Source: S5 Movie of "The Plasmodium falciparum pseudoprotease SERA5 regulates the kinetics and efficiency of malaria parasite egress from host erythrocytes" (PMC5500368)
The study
The authors delete the SERA5 gene in Plasmodium falciparum blood stages with an inducible recombinase (DiCre, triggered by rapamycin) and test whether this abundant protein of the parasitophorous vacuole has a role in egress, the release of daughter merozoites from the host red blood cell.

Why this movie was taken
It shows C6_ΔSERA5, a cloned SERA5-null line derived from rapamycin-treated floxSERA5-3B6 and expanded over about 12 weeks. Schizonts were held just before egress for 4 h with compound 2 (1 µM), a reversible inhibitor of the parasite kinase PKG, then washed and filmed without it at 37°C. S3 Movie (rapamycin-treated parental clone 1G5DC, released from a different PKG inhibitor, compound 1) is the comparison. Single panel, label-free DIC, no fluorescent marker. Imaging began 4.5 min after the first wash, so clock zero is not the moment of washing. Frames about 5 s apart; printed clock runs 00:00:00 to 00:24:57 (about 25 min). Scale bar 10 µm.

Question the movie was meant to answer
When and how do schizonts of this SERA5-null clone undergo egress after the inhibitor is washed away, and how do the merozoites behave?

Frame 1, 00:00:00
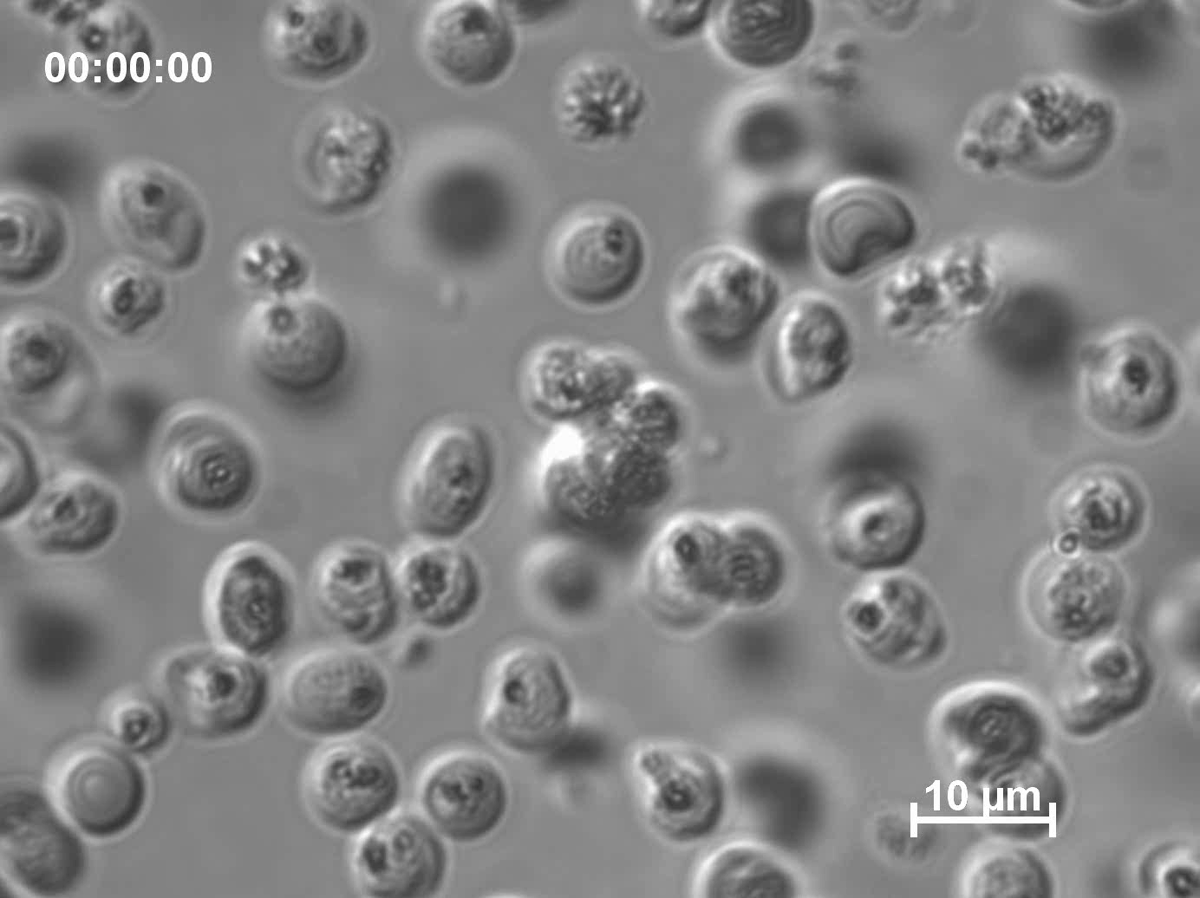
The cells here are red blood cells carrying mature *Plasmodium falciparum* schizonts, in which daughter merozoites lie inside a parasitophorous vacuole (PV) within the host cell, around a residual body packed with haemozoin. From other work, PKG activity, together with a calcium signal, discharges the protease SUB1 into the PV. SUB1 cleaves SERA5, SERA6 and MSP1. The PV membrane then breaks and the red cell membrane becomes leaky; soon afterwards SERA6-dependent cleavage of the host β-spectrin skeleton lets that membrane rupture and merozoites disperse [PMC8167364]. SERA5 resembles a papain-family protease but has serine in place of the catalytic cysteine, so its role is unclear. Compound 2 stalled these parasites upstream of SUB1 release. In other work, washing it out lets most of a population egress within about 10 to 20 min [PMC8167364], so the timing and quality of egress without SERA5 can be read against that.

At least 4.5 min after the first wash, most schizonts are still enclosed in a smooth host cell outline, often with a compact haemozoin spot. In the close-up, one host cell holds a granular parasite mass, probably individual merozoites, but a single DIC view cannot show whether its PV membrane is intact. A few bare, knobbly merozoite clusters have no obvious host envelope, so some egress preceded filming, either after the wash or during the block. Their clumping cannot yet be ascribed to SERA5 loss.

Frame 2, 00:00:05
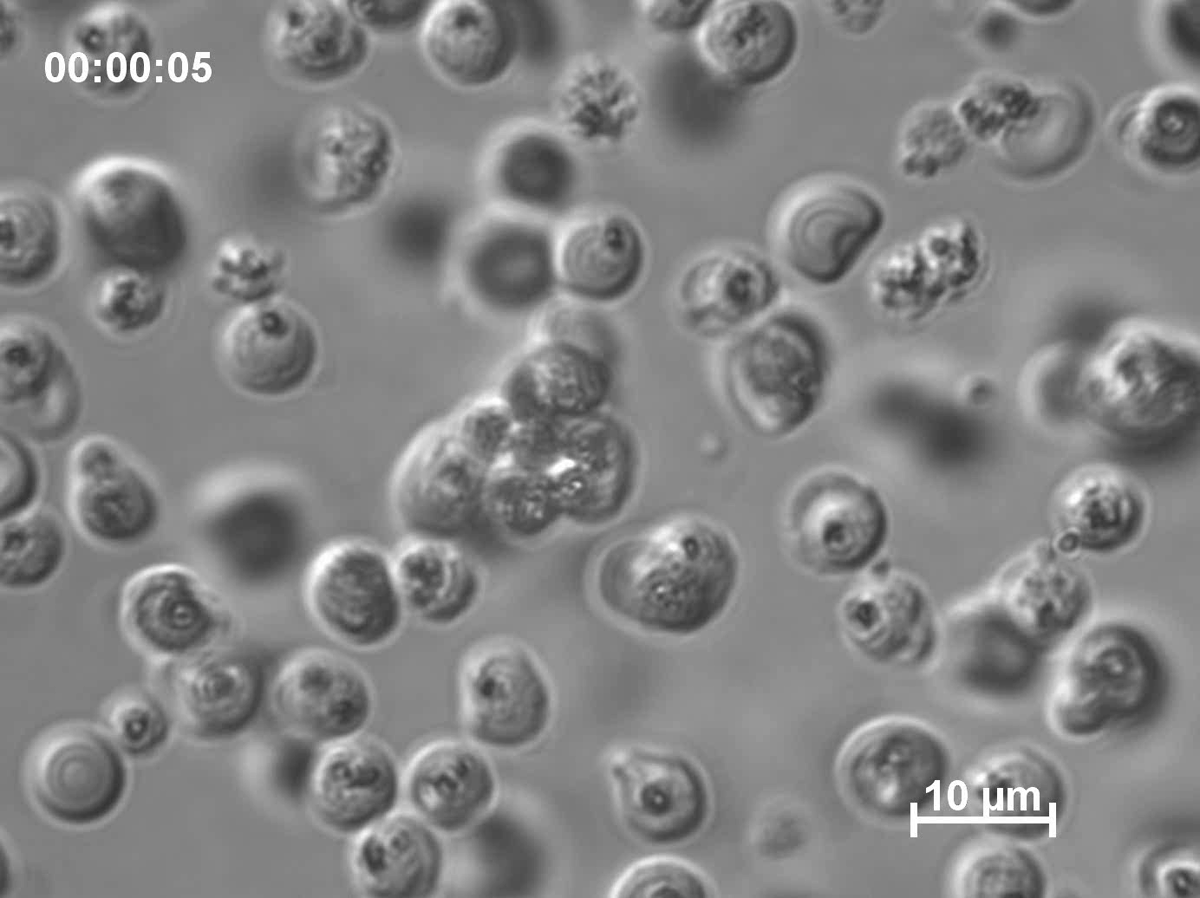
No new egress is visible in these 5 s. The changes are mostly host cells drifting, settling into focus and rolling, as expected soon after loading the chamber. The largest apparent change is in the central aggregate, which rolls as a group toward its left. The smooth outlines that seem to enclose its granular masses on either side lie where settled schizonts already sit, so the aggregate is passing over intact neighbours rather than containing them. Its own members are smaller, coarsely granular bodies that stay joined as they roll. Most other schizonts keep their host envelope and compact haemozoin.

The bare merozoite clusters hold together while they shift: the paired cluster moves without shedding merozoites, so its members are tethered to one another or to residual material, not just crowded together. This strengthens the earlier reading of clumping, but these parasites escaped before filming, so SERA5 loss, inhibitor treatment and handling all remain possible causes. If PKG signalling has restarted in the enclosed schizonts, its early steps are not resolvable here, and no fresh rupture yet marks their timing.

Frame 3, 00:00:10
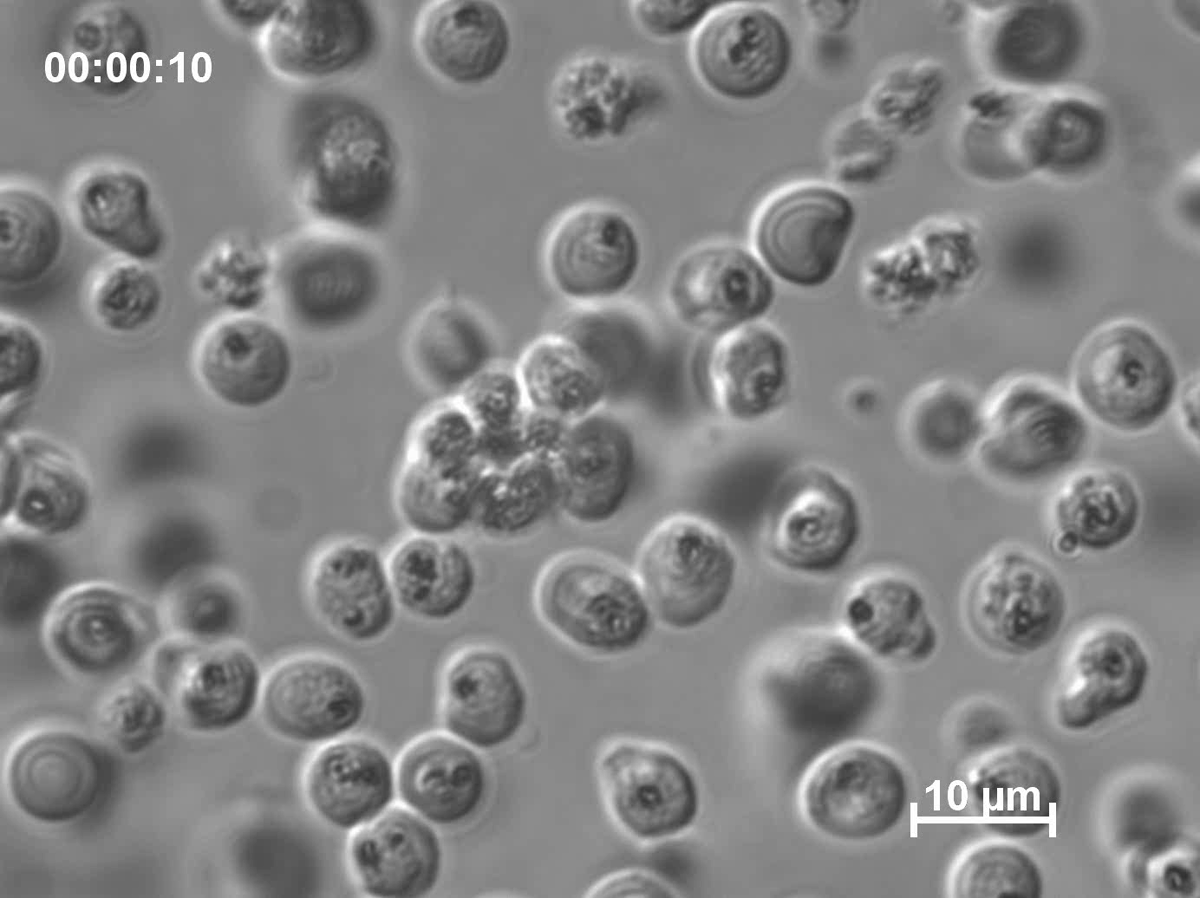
No schizont visibly ruptures in this interval, so the restart of egress after washout still has no visible first event. The host cells are mainly settling: blurred cells come into focus and neighbours shift. The schizont beside a bare merozoite cluster keeps its round, smooth host membrane and compact haemozoin, and the touching pair below the central aggregate also stays enclosed. SUB1 discharge or PV membrane changes could already be under way in such cells, but nothing here shows them.

As the central aggregate rolls on, its members become easier to separate from the cells it passes. The large, smooth-edged schizonts on either side of it keep their places on the glass while the smaller, coarsely granular bodies move together between them. The larger cells are therefore settled neighbours with intact host membranes, and the joined granular bodies are either clumped merozoites or parasites still held in a close-fitting membrane. The bare clusters elsewhere also remain together through this movement, with no clear shedding of merozoites. Their cohesion therefore persists, but its cause is still unknown because their egress was not filmed.

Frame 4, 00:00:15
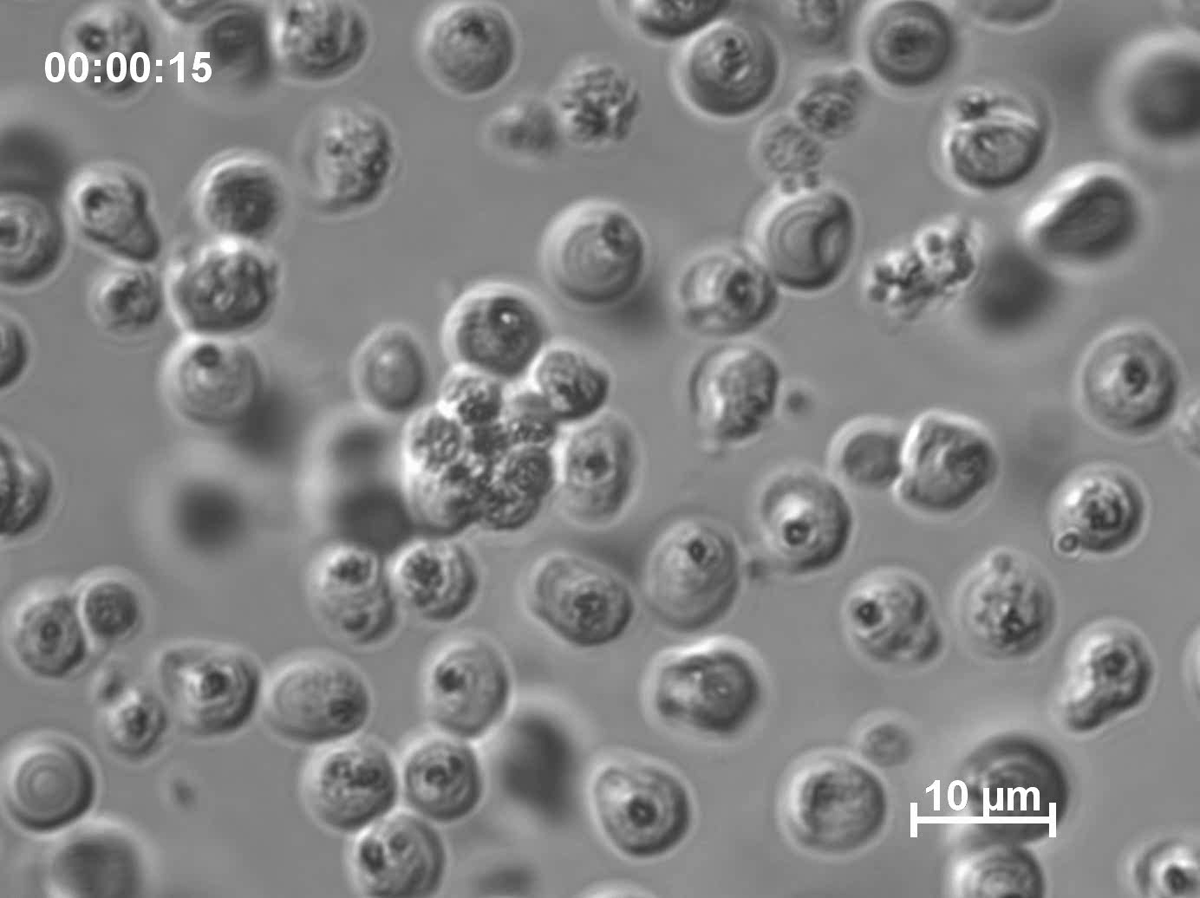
No schizont visibly ruptures in this interval, and host cells are still settling. The cell that hung out of focus beside the bare merozoite cluster has probably come down over it. A large, mottled cell now occupies the cluster's place, with ragged granular bits at its edge that are likely merozoites lying under or against it. This is probably overlap rather than dispersal or a new egress event. The round schizont touching it keeps its smooth host membrane and compact haemozoin.

Merozoite clusters elsewhere still move as units. The pair near the upper right drifts together until it abuts a smooth-edged cell, with a few small bodies at the contact. These may be merozoites, but a passive collision is enough to explain them, and attachment or invasion cannot be inferred. The other paired cluster now shows its individual merozoites more clearly. It looks more open, but a change of focus or tilt could do this, so it is not yet evidence of separation.

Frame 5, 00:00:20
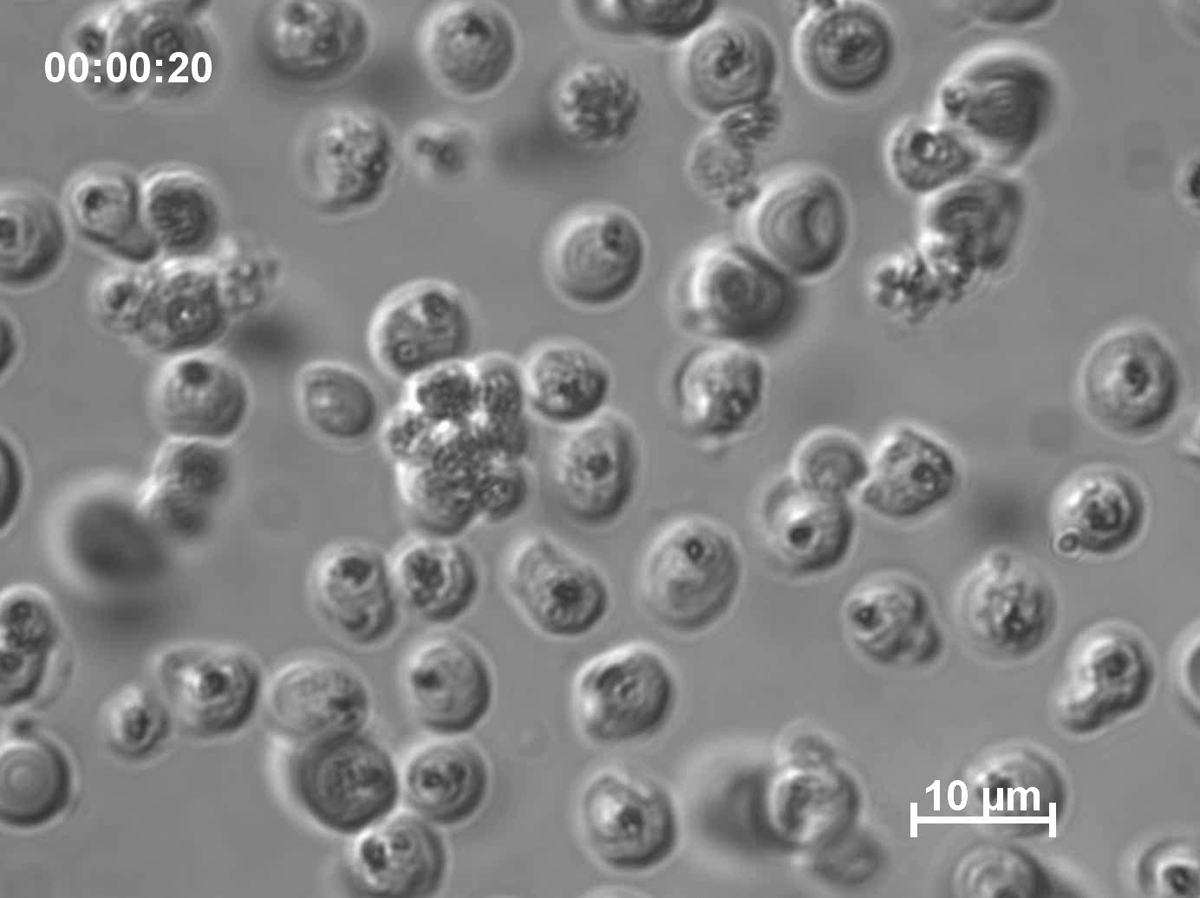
No schizont visibly ruptures in this interval either. Host cells are still settling and bumping into one another, and none shows swelling or sudden loss of its smooth envelope that would mark the end of the PKG-to-SUB1 sequence.

The overlap suggested in the last note is now better supported. The large mottled cell has shifted, and a ragged merozoite cluster shows at its edge while the cell keeps its outline, so those granular bits were probably beside or beneath it. At upper right, another host cell has come to rest against the open merozoite cluster, which stays in one piece.

The pair of clusters among the upper cells also moves as a unit. In contrast, a small, blurred granular body drifts away from the round merozoite cluster it seemed to touch, so not all apparent pairs are firmly tethered. The central aggregate has rolled again. Its uppermost cell now shows two dark bodies, possibly two haemozoin deposits from a double infection, though orientation makes this uncertain.

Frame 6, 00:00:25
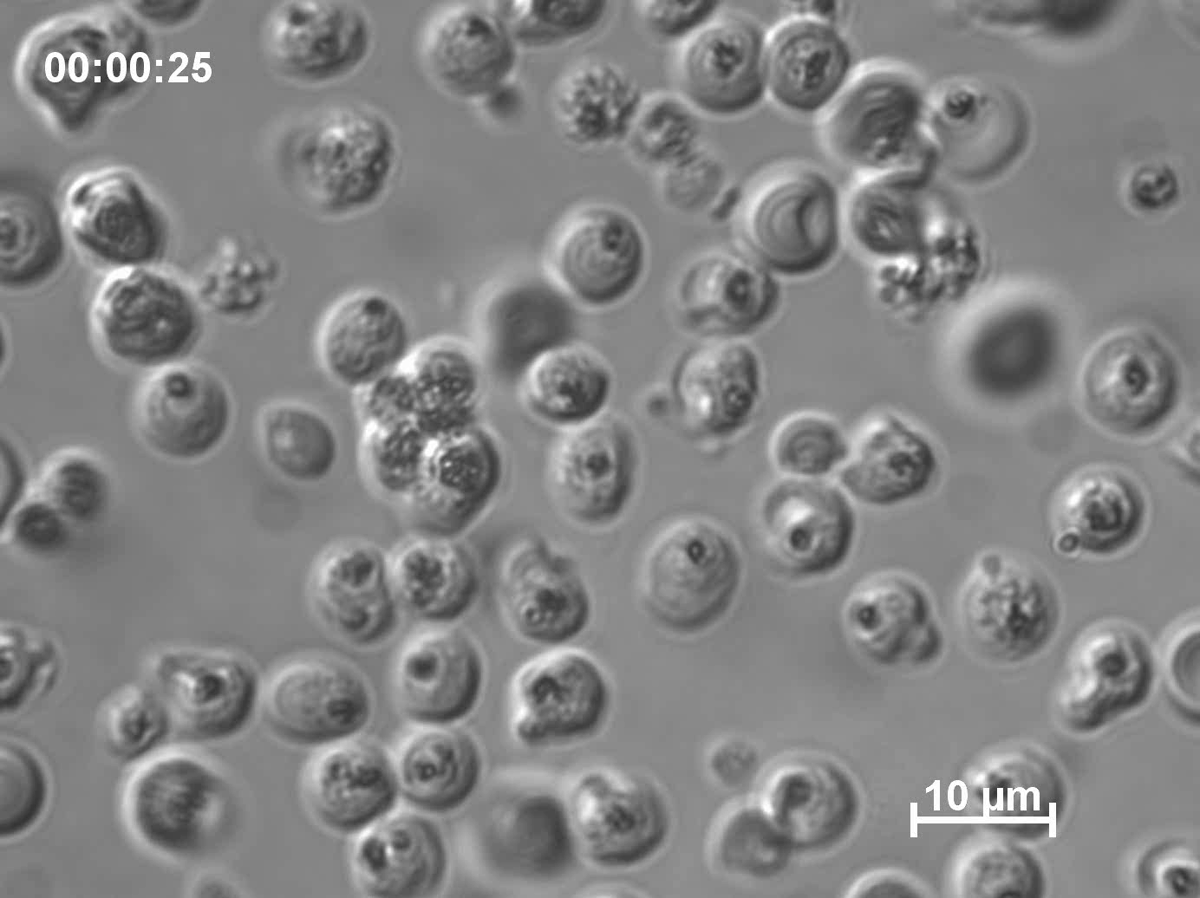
No schizont visibly ruptures in this interval, so the first filmed egress after washout has yet to come. The central aggregate keeps rolling, and one of its granular bodies now lies over the settled oval schizont at its lower side. The pair looks like a parasite mass set to one side within a smooth host cell, but this is overlap, not PV membrane breakdown: the oval cell has kept its place since the start. The neighbouring cell at the aggregate's upper edge no longer shows two distinct dark bodies, so the suggested double infection remains unsupported.

At upper left, a host cell shifts away from a loose merozoite cluster, which stays nearly in place and comes into focus. The merozoites therefore cohere with one another more firmly than with that neighbour. The paired cluster at upper centre drifts against the round one, with all three still holding together. Nearby enclosed schizonts keep their envelopes and compact haemozoin, although PKG signalling could be proceeding unseen.

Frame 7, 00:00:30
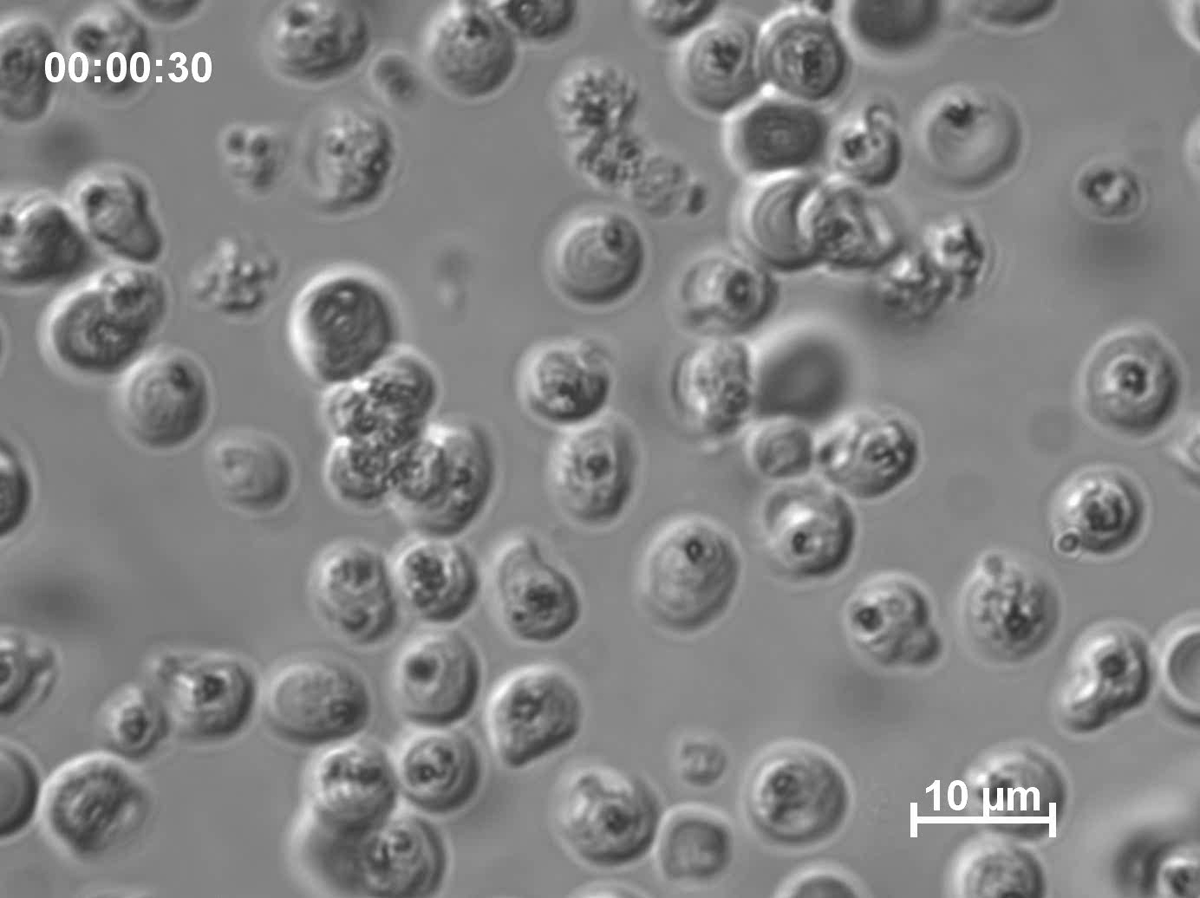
No schizont visibly ruptures in this interval, so the parasites released from the PKG block still show no first egress. Enclosed cells mostly drift and roll, keeping smooth host membranes and compact haemozoin. A small group of rounded bodies now lies beside the granular cell at upper left. That cell is still intact, so the group probably settled in from above rather than being released by it.

The merozoite clusters remain cohesive. The upper-centre clusters now form a touching chain. The open cluster at upper right looks more two-lobed as the adjoining host cells shift, but its lobes still touch and no merozoites clearly leave, so tilt or slight stretching is enough to explain it.

The central aggregate has rolled further, and its granular body now extends past the edge of the oval schizont beneath, confirming that the two only overlap and that the oval cell's host membrane is whole.

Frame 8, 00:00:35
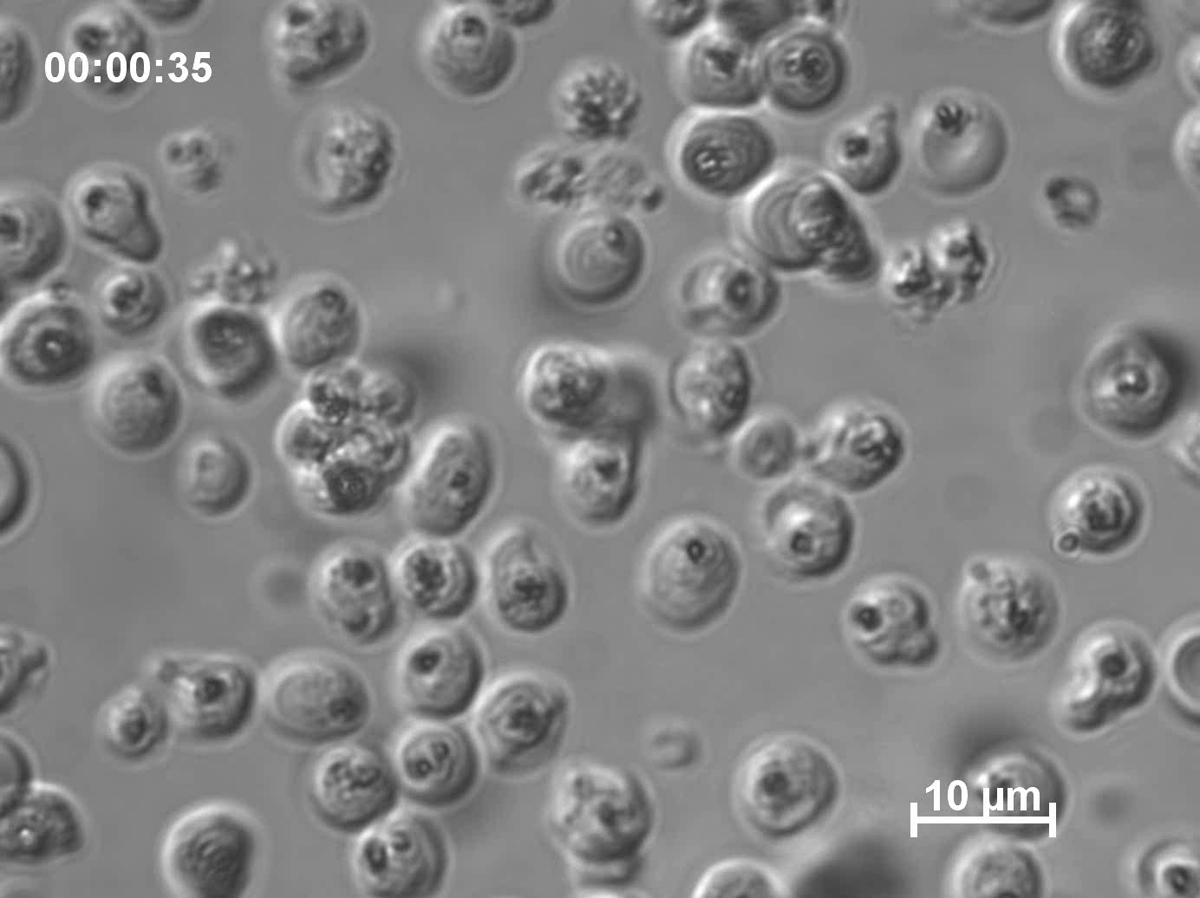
No schizont visibly ruptures in this interval, so the first filmed egress after the PKG block is still to come. The central aggregate rolls clear of the oval schizont it had been crossing. That schizont now stands free, in the place it has held from the start, with its host membrane and compact haemozoin unchanged by the contact. The aggregate itself stays packed, so its members are bound to one another but not to the intact red cell they passed. Its lobes are probably clumped merozoite masses, but some have smooth edges, so residual membrane or enclosed parasites remain possible.

At far left, an apparently lobed host cell resolves into two cells, each keeping its outline, again showing overlap rather than egress. In the upper-centre chain, the paired clusters swing away from the round one but stay together. Merozoites thus cohere more strongly within clusters than clusters do with neighbours; whether SERA5 loss contributes is still untested.

